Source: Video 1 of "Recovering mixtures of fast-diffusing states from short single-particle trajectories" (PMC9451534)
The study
The authors develop and compare statistical methods for working out how proteins move inside living mammalian cells, using the tracks of individual fluorescent molecules. They test the methods on simulations and on tagged proteins in live human U2OS osteosarcoma cells.

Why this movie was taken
It is an example of the raw data and of the tracking output. NPM1 (nucleophosmin) carries a HaloTag, labelled with the photoactivatable dye PA-JFX549 so that only sparse molecules are switched on at a time. Imaging is by inclined (HiLo) illumination of a thin slice, with 1.5 ms excitation pulses and one frame every 7.48 ms. There is no drug treatment. Left: camera image in grey, with clock and 2 µm scale bar. Right: apparently the same image with detection and tracking marks overlaid; each trajectory has its own arbitrary colour. The printed clock runs from 77.0440 to 79.2805 s. Pixel size is 160 nm. No nuclear or nucleolar outline is labelled. Some file frames are repeats.

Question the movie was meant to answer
What do single labelled molecules look like from frame to frame, how do they move, how long can each be followed, and how do the tracking marks relate to the spots?

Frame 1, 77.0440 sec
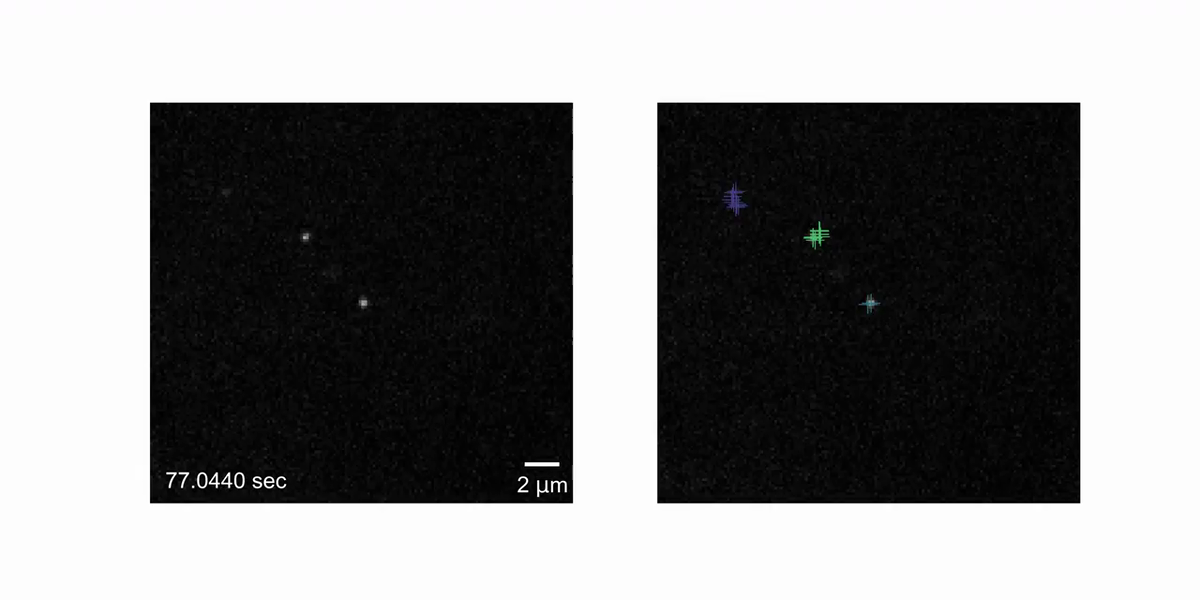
The system is nucleophosmin (NPM1) inside a living U2OS cell. From other work, NPM1 is an abundant, mostly pentameric protein that concentrates in the granular outer region of the nucleolus, where it binds rRNA and arginine-rich proteins, helps build the condensate and supports ribosome assembly. It also exchanges with the nucleoplasm, so individual molecules should alternate between slow, interaction-rich states and freer diffusion. The experiment probes that mixture: each HaloTag carrying a switched-on dye reports one NPM1 subunit, while its unlabelled or dark partners stay invisible.

At this moment only a few NPM1 molecules are emitting. Two make compact, bright spots and a third is much fainter, all well separated, so linking positions between frames is fairly unambiguous. The compact spots mean that these molecules moved little during the 1.5 ms pulse and lie near focus; the faint one is probably deeper or shallower in the cell. A dim, diffuse patch between the two bright molecules carries no track and may be an out-of-focus molecule.

The three tracks already hold several positions each, clustered within roughly a micrometre or less, which suggests slow or confined motion, perhaps in nucleoli. Without an outline, that location is a guess, and localization error contributes some scatter.

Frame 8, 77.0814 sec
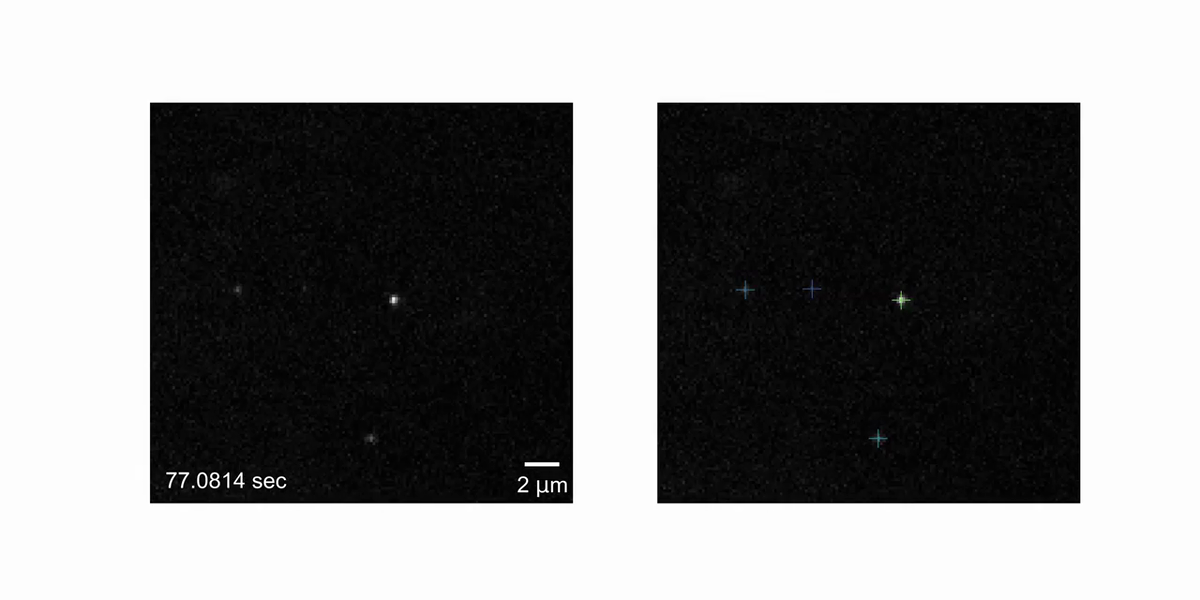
The NPM1 population has not rearranged; the set of visible molecules has turned over within 37 ms. The brightest NPM1 vanished within one 7.48 ms interval, most simply because its dye bleached or entered a dark state. Its neighbour stayed within the same half-micrometre or so but dimmed before disappearing, which suggests drift out of the thin focal slice. That persistence supports slow or confined motion for this molecule, probably from binding or crowding. A short track also began near the lost faint molecule, perhaps the same one returning; a diffuse, untracked glow there now may be it defocused.

Four molecules now appear together at new positions, each with a single localization. They are probably freshly photoactivated, possibly by one activation pulse, or have entered focus; the last tracked molecules would have had to jump micrometres in 7.48 ms to account for them. Their mobility cannot be judged yet. Track length here therefore reflects dye and focus lifetime, not how long NPM1 stays bound.

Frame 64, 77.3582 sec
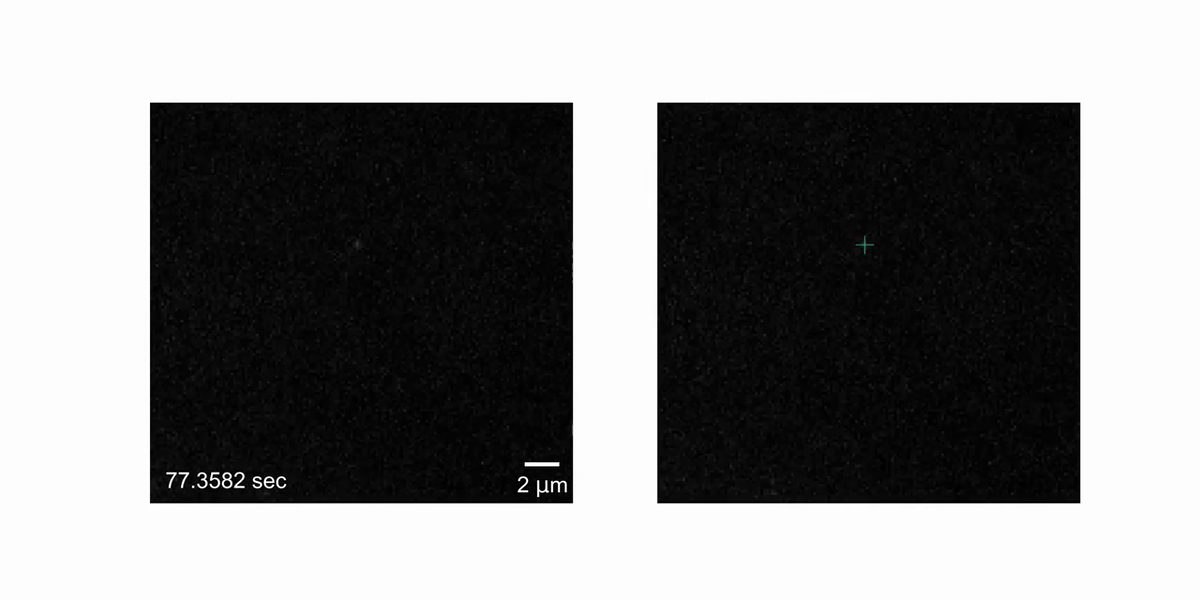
NPM1 now shows two kinds of mobility. One of the four molecules just seen, the faint leftmost one, keeps emitting for about 130 ms, until 77.209 s, while its localizations stay within about 0.3 µm. A freely diffusing protein would usually wander a micrometre or more in that time, so this NPM1 is probably held by a large, slow partner such as nucleolar RNA-protein assemblies, though no outline confirms the site. Its three companions are gone within 45 ms. A blurred molecule that appears at 77.126 s also keeps its place for about 40 ms.

By contrast, a later molecule steps roughly 0.5 µm out and back within three localizations (77.253–77.268 s), consistent with fast diffusion, although so few steps are weak evidence. Another seen with it stays more clustered.

Moments with no detections, and the single faint localization now, reflect sparse activation, bleaching and loss of focus; the dark NPM1 pool remains. This refines the earlier point about track length: mobility matters too, because fast molecules leave the thin slice sooner, so long tracks over-represent slow NPM1.

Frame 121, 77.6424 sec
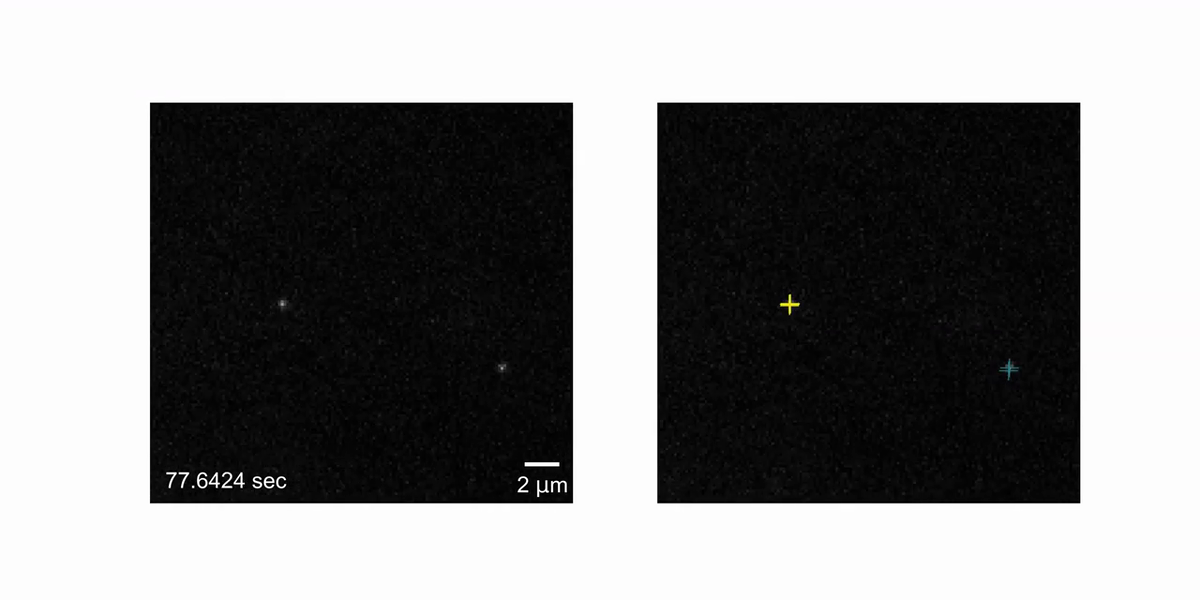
NPM1 continues to show a spread of mobilities, and two molecules now make the contrast clear. One, in focus from 77.425 to 77.515 s, hardly moves for its first 30 ms, then covers about 1.4 µm in the next 60 ms: its steps grow from about 0.1 µm, close to localization error, to nearly 0.3 µm per 7.48 ms. An NPM1 released from a slow partner would move like this, but a run of short steps can also occur by chance in ordinary diffusion. It vanishes one interval later while still sharp, probably by bleaching or a dark state. The left molecule, first detected at 77.583 s, sits almost exactly where it was about 60 ms later, as expected if NPM1 is held by large, slow RNA-protein assemblies.

The right-hand molecule may not be new. A blurred molecule, tracked nearby from 77.470 to 77.523 s within a few tenths of a micrometre, gave way to a glow that lay closer to the present site by 77.605 s. A sharper molecule then stepped about 0.6 µm there, and the present one started within about 0.3 µm of it 15 ms later. One NPM1 moving through the focal slice could explain this, its path split into three tracks; separate molecules could too.

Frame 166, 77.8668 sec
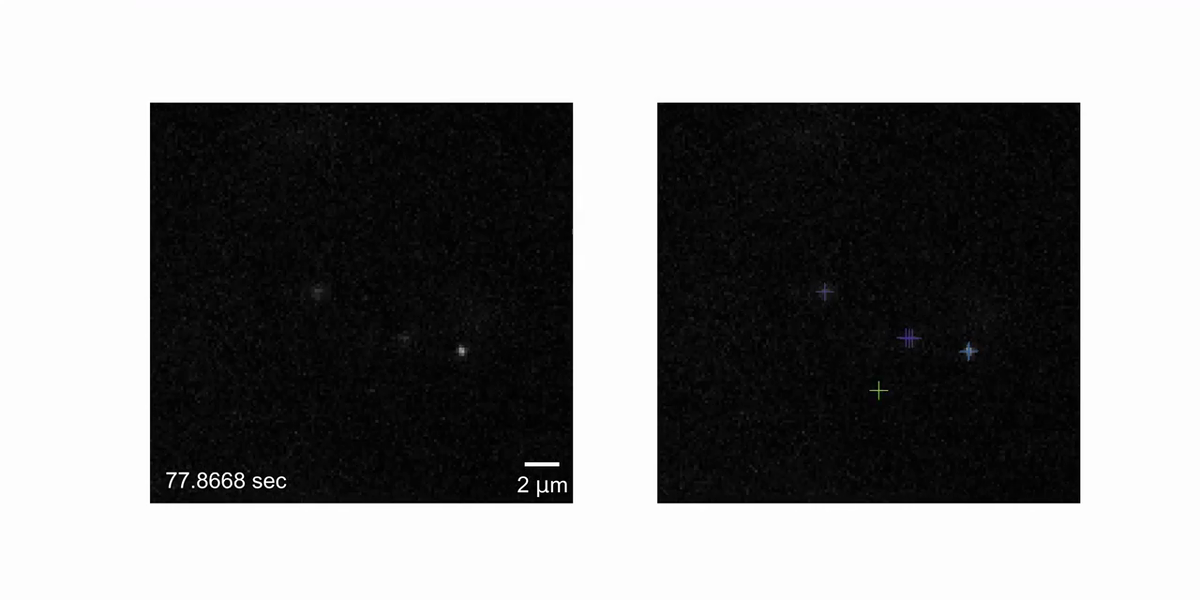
One NPM1 is probably held nearly still for about 170 ms, the clearest immobile behaviour so far. The left molecule stays well within a pixel of its first position from 77.583 to 77.755 s, its localizations scattering by only about 0.02 µm, and is gone 7.48 ms later. After going dark at 77.702 s it carries a new track identity at the same site by 77.717 s, most simply because its dye blinked and the software split one dwell in two. This supports binding to a large, slow RNA-protein assembly, although free dye stuck to a fixed surface would look similar, and a second molecule at the same site is possible.

The right-hand molecule of the previous view shifts about 0.3 µm, blurs and is gone by 77.680 s. Other molecules are briefer: one focused spot and a blurred one nearly 2 µm from the held molecule each last about two camera frames, too little to judge mobility.

After about 60 ms with no tracked molecule, four tracks are present. The faint central NPM1 has stayed within about half a micrometre for at least 37 ms, and the bright right one has so far barely moved between two localizations. The lowest mark has no clear spot beneath it, so it may be a dim molecule or a false detection.

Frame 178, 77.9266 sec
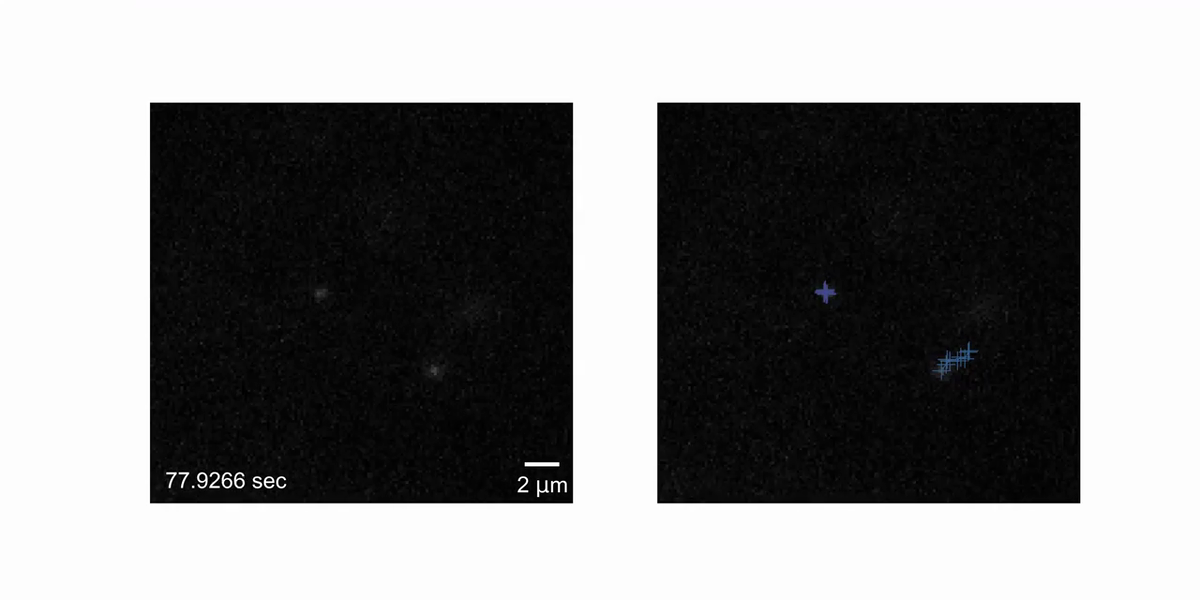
NPM1's two extremes of mobility now run side by side for the same 60 ms. The right-hand molecule travels nearly 2 µm, through linked steps of up to roughly half a micrometre per 7.48 ms, so the earlier impression that it was clustered no longer holds. Steps of that size suggest diffusion at a few µm²/s, plausible for NPM1 loose in the nucleoplasm. Its path leans one way, but a short random walk can do that without transport. Around 77.897 to 77.919 s it slows to about 0.3 µm, then moves on as it dims, probably leaving focus; the pause could be brief binding or chance.

The left NPM1 meanwhile stays within about 0.2 µm, consistent with attachment to a large, slow assembly. The central one also holds its place until it goes dark between 77.889 and 77.897 s.

Near the upper edge, a diffuse glow is tracked only as it sharpens, presumably an NPM1 approaching focus, and its two detections carry different track identities. The slice thus samples only part of each molecule's path.

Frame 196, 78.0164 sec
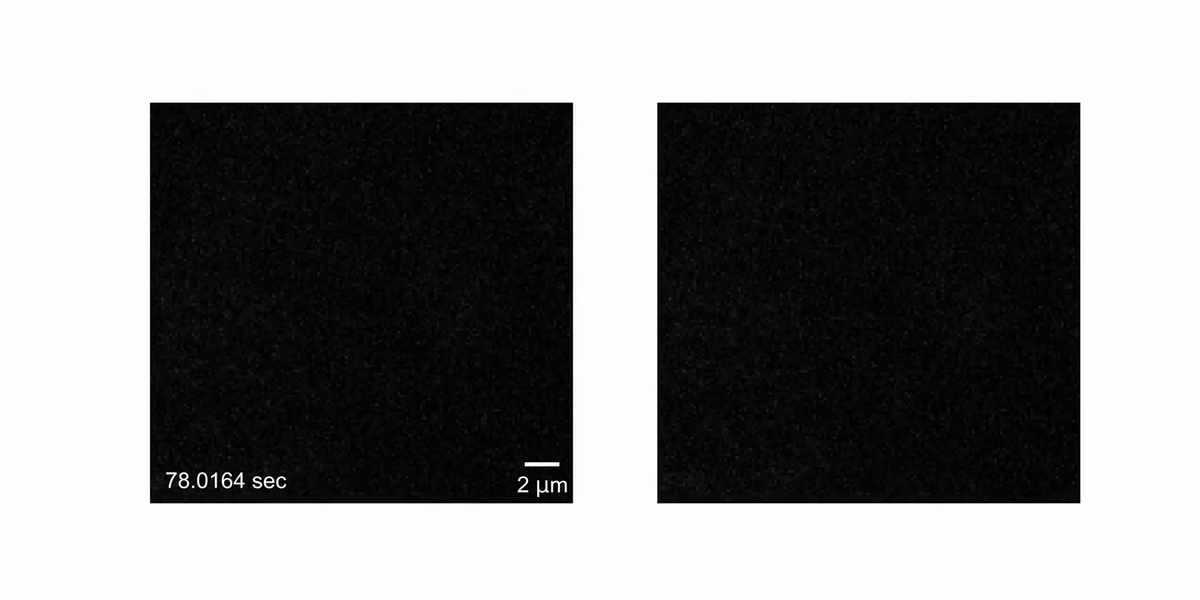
The fast NPM1 stops travelling and wanders locally, but its steps have not measurably shortened. From 77.927 to 77.994 s it changes direction and stays within roughly 0.6 µm, against nearly 2 µm over the previous 60 ms, yet it covers about 0.3 µm per 7.48 ms in both stretches, equivalent to diffusion at about 4 µm²/s. Binding to a large partner should have made the steps smaller, so free diffusion doubling back by chance is the simplest reading; entry into a small space that confines NPM1 without slowing it remains possible. The reversal further weakens any case for directed transport. It also sharpens again, so my earlier suggestion that it was leaving focus was wrong.

The held NPM1 stays at its site and is gone by 77.949 s, more like loss of dye emission than release. About 3 µm away, a newly visible molecule blurs into an untracked glow within 15 ms, probably by moving axially. Another blurred molecule lingers for about 60 ms yet is marked only once, so some slow NPM1 goes uncounted too.

By 78.001 s all are dark, as bleaching, dark states and defocus outpace activation.

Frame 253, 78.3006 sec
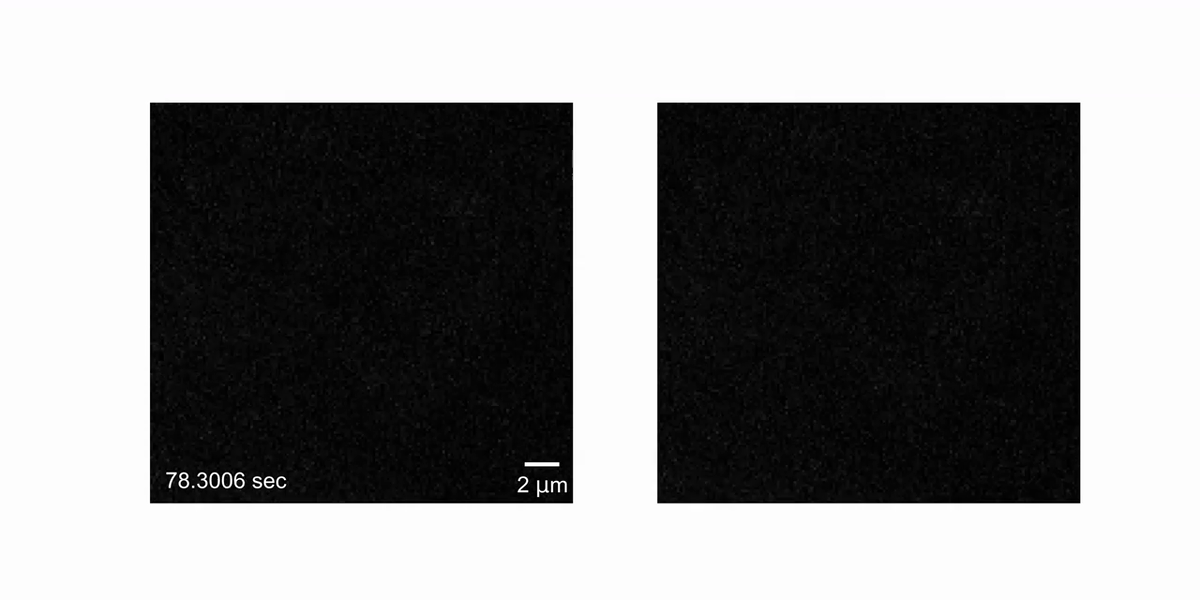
One NPM1 probably lingers in a small region while moving through the focal slice, and the software then probably joins it to a different molecule. A blurred molecule tracked from 78.039 to 78.084 s fades into a glow that is visible in most frames until 78.144 s, when it lies within about 0.5 µm of a sharp molecule that starts a new track 7.48 ms later. One molecule moving axially would explain this, though a second activation nearby is possible. It then wanders over about 0.6 µm while blurring.

Between 78.181 and 78.188 s the track jumps about 1.2 µm in a single 7.48 ms interval, far beyond what diffusion at a few µm²/s allows. At 78.188 s blurred light lies at the old site and the new one together, so two overlapping NPM1 molecules explain the jump better than release and recapture. The second stays within a few tenths of a micrometre and is gone by 78.218 s.

Near the right edge, another NPM1 is sharp at 78.196 s, steps and resharpens, defocuses into an untracked glow by 78.248 s, then is probably the one tracked again until 78.278 s: mobile and crossing focus repeatedly. Only a very faint glow remains now, several micrometres away and probably a different molecule.

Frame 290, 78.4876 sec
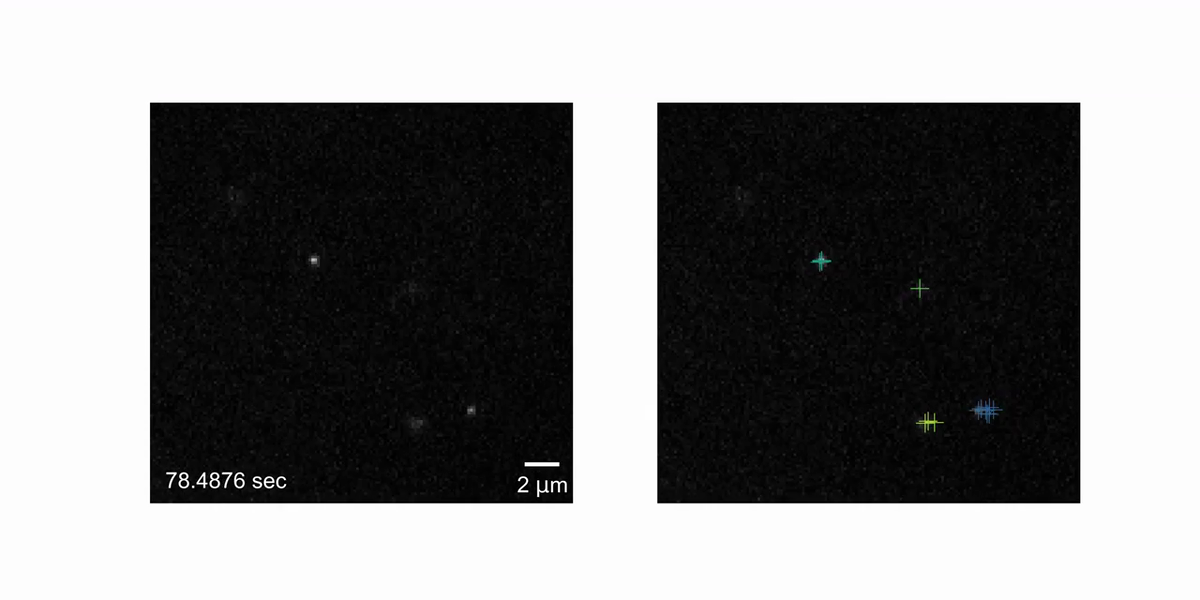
After a lull with only untracked glows, mostly slow NPM1 reappears, and four sites show it staying put. A left-central molecule holds within about a pixel for nearly 40 ms while its brightness fluctuates, and is gone by 78.405 s. One near the upper edge stays within a few tenths of a micrometre for about 70 ms despite a 15 ms gap and a change of track identity, again suggesting one dwell split by a blink. The molecule now sharpest, on the left, has not moved since its faint first detection 30 ms ago. Attachment to large, slow assemblies would explain these, though no nucleolus is outlined.

The fourth, a lower molecule, goes from blurred at 78.390 s to sharp, then to an untracked glow at 78.458 s, and is tracked again now under another identity about half a micrometre away. If it is one NPM1, it is laterally restrained for almost 100 ms while moving axially, perhaps because its partner or compartment moves; successive molecules are an alternative.

Its neighbour, about 3 µm away, drifts about 0.9 µm in 45 ms by steps of roughly a quarter micrometre, so it is looser, and slow free diffusion would explain it.

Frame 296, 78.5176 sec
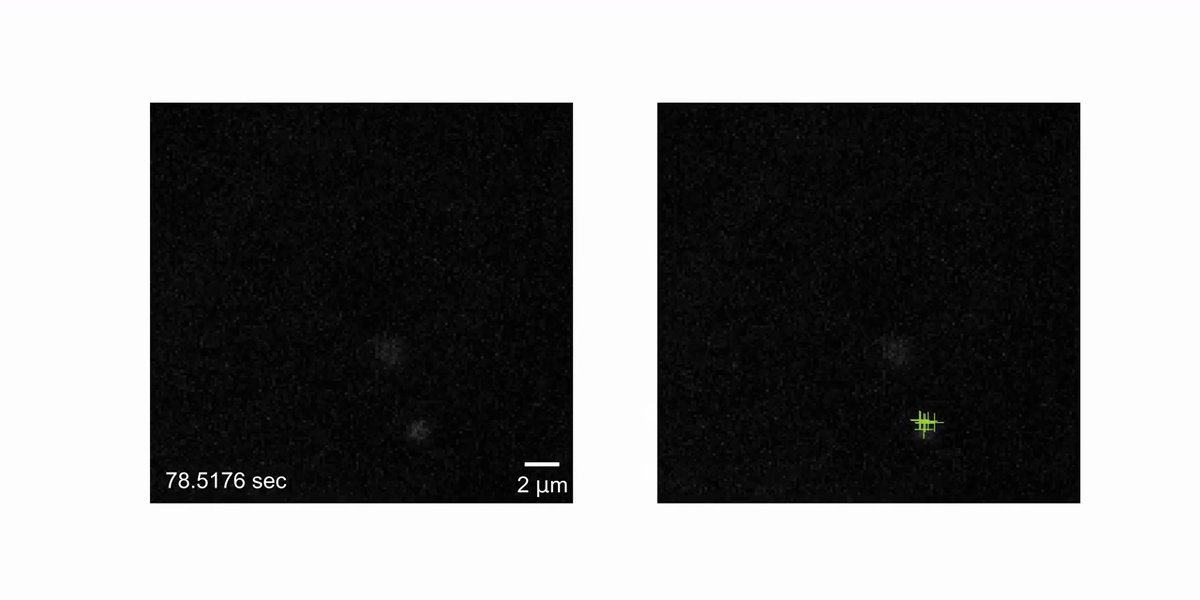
NPM1 loses three of its visible molecules while one slow, slightly defocused molecule persists. The left molecule dims without leaving its site, and the right one is still sharp at 78.495 s; both are gone one 7.48 ms frame later. Bleaching or a dark state explains this better than release or movement out of focus, and because they lie many micrometres apart, the shared timing is probably chance. The faint central molecule gave only one localization, too few to judge its motion.

The lower NPM1 keeps one track identity throughout, its localizations spreading over somewhat under 1 µm, with a final shift of about 0.4 µm. Weak interactions or crowding could slow it this much, but slow free diffusion over 30 ms could look similar, and blur adds localization error. This makes my earlier suggestion of lateral restraint less secure.

A broad, untracked glow appears abruptly about 4 µm away, probably an NPM1 newly activated outside the focal slice.

